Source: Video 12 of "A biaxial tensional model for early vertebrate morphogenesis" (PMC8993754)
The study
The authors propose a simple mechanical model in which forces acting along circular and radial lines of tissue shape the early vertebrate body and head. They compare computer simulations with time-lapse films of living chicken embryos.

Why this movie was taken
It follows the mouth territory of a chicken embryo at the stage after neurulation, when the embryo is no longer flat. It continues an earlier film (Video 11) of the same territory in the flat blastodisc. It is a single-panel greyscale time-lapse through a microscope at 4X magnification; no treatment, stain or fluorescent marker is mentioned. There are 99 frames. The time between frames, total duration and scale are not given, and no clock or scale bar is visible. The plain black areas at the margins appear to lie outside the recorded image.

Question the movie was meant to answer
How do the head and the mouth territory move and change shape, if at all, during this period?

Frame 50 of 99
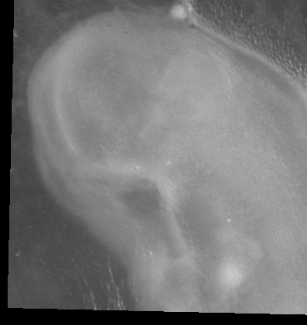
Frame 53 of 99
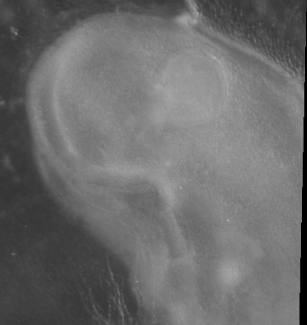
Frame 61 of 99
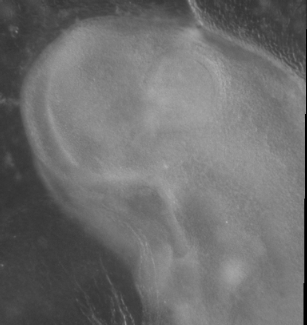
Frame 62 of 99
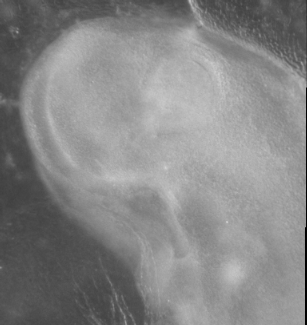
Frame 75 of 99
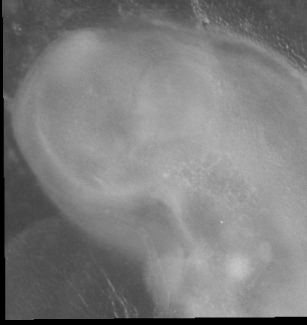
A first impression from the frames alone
The recess narrows to a small arched pocket against the brain floor, placed like Rathke's pouch. Seen: the recess is a broad dark triangle in frames 27 to 43. By frames 53 to 79 it is a smaller pocket with a curved roof tucked against the brain floor, while the floor dips and the strand shortens. Established: Rathke's pouch, the pituitary precursor, forms in the stomodeal roof just in front of the oropharyngeal membrane and touching the diencephalic floor. Inference: if the strand is the membrane, this pocket may be the pouch taking shape as flexure folds the stomodeal roof. The notes treat the recess only as a mouth cavity.

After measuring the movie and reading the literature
Bending head squeezes a dark mouth-side recess
In one filmed chick embryo, the brain floor moves down as the head bends and turns and a dark recess beneath it looks flatter; whether this is the forming pituitary pouch, or an existing space squeezed and seen from a new angle, is untested.

What cannot be tested comes first. This is 1 embryo, filmed in a single plane without label, turning as it bends. Tissue identity, lining, cause and true flattening are all untested.

The reader saw a dark recess under the chick forebrain shrink to an arched pocket and suggested Rathke's pouch, the source of the anterior pituitary. The shrinkage is seen, but its form differs. The roof comes down 25 pixels between frames 31 and 76 while the lower edge stays near one level, so dark height falls from 40 to 16 pixels, or 30 to 16 from frame 43. Width does not fall. The movie is spliced from runs with different light and focus, and dark area jumps at the joins. The roof edge moves one pixel at 3 of 3 joins tested, as between ordinary frames, so its descent is not a focus or brightness step.

Several measurements go against a forming pocket. The arched cap is already there by frames 31-35 and rides down at near-constant thickness. Curvature shows no consistent increase. The older triangle persists as a grey wedge along the strand, so only the dark core is shown to shrink. Some also go against my own reading: the lower edge is soft, falling 6 pixels between frames 40 and 43 and jumping 4 at one join.

The strand tilts from 11 to 20 degrees by frame 76, the far eye vanishes, and the near eye slides over the strand (read by eye). Part of the height loss may be a change of viewing angle.

What the recess is remains open. In late profile frames its upper corner lies about where Rathke's pouch should be (inference). However, the paper's nearly frontal Fig. 9B shows dark patches on both sides of a bright midline strand, and a paired space is not a median pouch. None of 5 other movies opened resolves this corner. Fig. 9B shows a similar change by eye in what may be a second embryo. The authors discuss mouth contraction and flexure but not, in the passages read, the pituitary.

My reading: ordinary flattening of a space beneath the brain as the head flexes and turns. The pituitary reading is compatible but untested. Folding of the pituitary placode into the stomodeal roof during flexure is already described, leaving only an unlabelled live trace as new. Optical sections with Pitx2 or Lhx3 label at matched head angle would decide.

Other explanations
R1. Early Rathke's pouch, a median stomodeal ectoderm pocket against the hypothalamic floor: about 18%. For: position in late profile frames, with the strand sloping to the mandibular bulge; PMC4330794 has the pouch recognisable from HH12 during cephalic flexure and its roof under the tubero-infundibular area by HH14. Against: arched cap already there by frame 31-35, no clear growth of curvature, the space shrinks rather than deepens, no lining resolved.

R2. One of a pair of dark spaces flanking a midline strand (lateral pharyngeal or mesenchymal space, or vessel), not a median pocket: about 25%, overlapping with the main explanation. For: the near-frontal stills of Fig. 9B show dark patches on both sides of the strand, left stronger, and a right-hand patch sits beside the strand in the film. Against: in late profile, left and right of the strand could instead be stomodeum and pharynx.

R3. Change of view alone, no real flattening: about 15%. For: marked turning over the same frames; no correction possible. Against: the strand tilt and brain-floor descent run together with flexure visible in the outline, though these too are projected.

R4. Focus, brightness or splice artefact: under 3% for the roof descent (3 of 3 joins smooth); likely part of the apparent loss of dark area.

The figures overlap and do not sum to 100.

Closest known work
Nearest: PMC4330794 (opened), chick adenohypophysis fate map. Same: stage range, site, and the link with head fold and cephalic flexure; the median placode hinges into the stomodeal roof, is recognisable as a pouch from HH12, and forms the pouch roof under the hypothalamus at HH14. Differs: fixed, labelled embryos and schemata. Left as new: only a live, single-embryo, unlabelled trace of the recess height falling, with its tissue unidentified.
PMC5612254 (opened): chick Rathke's pouch under the tuberal hypothalamus at E3-E5; later, fixed tissue.
PMC3635870 (opened): Rathke's pouch at the ectoderm, endoderm and crest boundary, in mouse; anatomy only.
PMC10973335 (opened): head rocks forward and mouth folds inward in normal chick development; no mention of the pouch in the passages returned.
PMC9674774 (not opened, seen): nose morphogenesis, apparently related work.

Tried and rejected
Thresholded dark area: jumps 30-50% at splices and leaks into the surroundings. Untracked edge finding: lower edge unstable, and the roof edge switches between cap top and cap bottom; replaced by continuity-tracked edges. Roof curvature fit: too noisy for more than 'no consistent increase'. Profile films MOESM15 and MOESM2, cropped and brightened: the corner is hidden by glare or too coarse. MOESM14, 3 and 11: wrong stage or view. Searches on Rathke's pouch and on related films gave no live imaging of chick pouch formation. Not done: no control region was tracked for distortion of the whole frame by the movie's registration.

